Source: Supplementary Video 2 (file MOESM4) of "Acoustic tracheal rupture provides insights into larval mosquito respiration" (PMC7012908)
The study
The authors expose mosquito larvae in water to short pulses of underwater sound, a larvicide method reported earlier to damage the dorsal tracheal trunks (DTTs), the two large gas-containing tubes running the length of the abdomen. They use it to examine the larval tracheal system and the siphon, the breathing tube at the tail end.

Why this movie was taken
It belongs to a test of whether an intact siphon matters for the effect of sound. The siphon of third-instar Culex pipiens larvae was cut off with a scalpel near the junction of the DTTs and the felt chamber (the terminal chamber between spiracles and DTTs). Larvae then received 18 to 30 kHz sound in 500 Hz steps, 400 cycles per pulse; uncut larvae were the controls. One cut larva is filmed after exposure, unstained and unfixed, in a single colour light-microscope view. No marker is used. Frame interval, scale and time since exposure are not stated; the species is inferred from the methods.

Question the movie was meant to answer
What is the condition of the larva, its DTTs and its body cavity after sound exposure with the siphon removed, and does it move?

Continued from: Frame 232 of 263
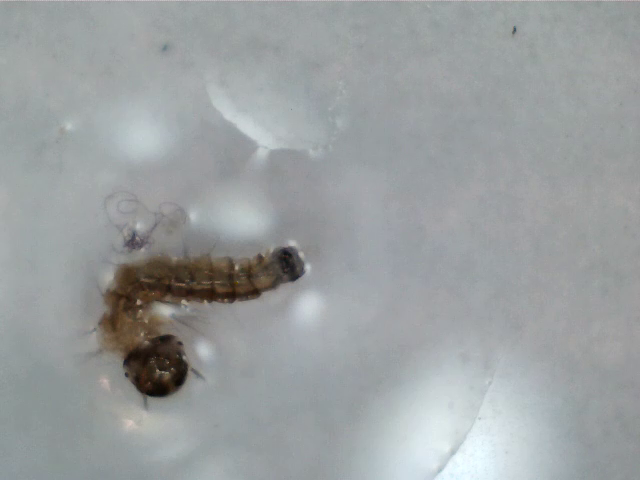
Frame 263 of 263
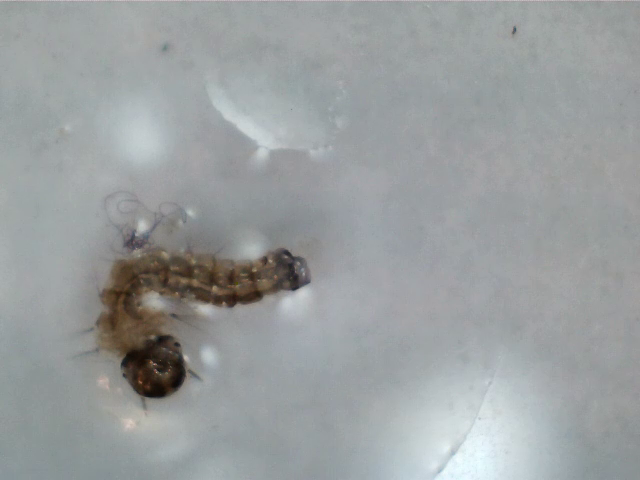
The larva completes the outward curl of its tail, then eases and rests, as it did after the first S-bend. The siphon stump tips outward a little further until about frame 234 and then drifts back. Until about frame 247 the abdomen turns about its long axis, the right-angle fold at the thorax rounds out, and the stump rolls from a nearly end-on to a side view. Muscles on the outer side of the tail and inside the front fold probably relax; little changes afterward. The larva rests here in a shallow S and not in a hook, so its resting posture seems to depend on the bout before it. Low muscle tone or the balance of stiff cuticle and body fluid could hold either pose.

As the body rolls, one pale line becomes continuous from the bend into the middle segments, beside a broken second line. Narrowed DTTs, gut and vessel remain possible. The larva is very probably alive, moving in bouts without swimming. No full gas-filled trunks or visible spill of tissue appear, but without an uncut control, surgery and sound cannot be separated as causes.

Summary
A mosquito larva normally breathes through its siphon, which feeds air to two gas-filled DTTs. It bends by shortening longitudinal muscles against pressurised body fluid. This larva has a blunt siphon stump and rests in a hook until frame 111, its tail still settling slightly at first. Three bouts follow, at about frames 111–130, 143–173 and 217–247, separated by pauses. In the first, the hook opens, the head squares with the thorax, the bend moves headward and the tail curls outward into a shallow S (frames 118–130). In the second, the bend passes tailward (150–155) and the abdomen folds into a hook tighter than the first (155–165). As this bout ends, paired projections, probably mouth brushes, appear at the front of the head (173); they stay out until frame 218. The third bout begins as they disappear, tightens the hook into a U (222), then repeats the first sequence (226–234). The larva rests in a shallow S from about frame 247. Segment-by-segment nerve control of muscle best explains this, though touch or water movement may contribute. A thin, interrupted pale line persists through the bending, fading mainly as the body rolls.

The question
The movie answers partly. Movement is clear: the larva bends, rolls and turns its head in three bouts and probably opens and closes its mouthparts (173, 219), so it is very probably alive, but it makes no swimming stroke. How fast it moves cannot be said, because the frame interval is unknown. Its body wall looks outwardly continuous, with no visible spill of tissue or escaping bubble. The state of the body cavity is otherwise hidden by pigmented cuticle and glare, and no heartbeat or gut wave is seen. No broad, silvery DTTs appear. Thin paired lines (frames 118, 230–232, 263) could be narrowed DTTs, but gut or vessel edges also fit, so intact, collapsed, flooded or torn trunks cannot be separated. Without an uncut control or pre-exposure view, the movie cannot show whether siphon removal altered sound injury.

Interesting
1. The larva repeats an ordered sequence in bouts one and three, while bout two sends the bend tailward. This may be a patterned repositioning program that survives injury. Confidence is moderate, from two repeats. Long recordings of untreated, cut-only, sound-only and combined larvae, with segment tracking and controlled touch, would test it.

2. The head stays almost in place while the abdomen swings widely. The head may be held by surface film, shallow water or contact with the dish, turning a would-be swimming stroke into bending on the spot; weak muscle could look similar. Confidence in the head's near-stillness is high, in its cause low. Filming the same larva in deeper water and from the side, with the frame rate recorded, would separate these.

3. Paired projections appear at the front of the head within one frame interval as the second bout ends, stay out through the rest, and vanish as the third bout starts. They may be mouth brushes, which would mean that head muscles and their nerves still work. Confidence is high that they appear and disappear, moderate that they are brushes. A close view from below would identify them, and offering particles would show whether the larva still feeds.

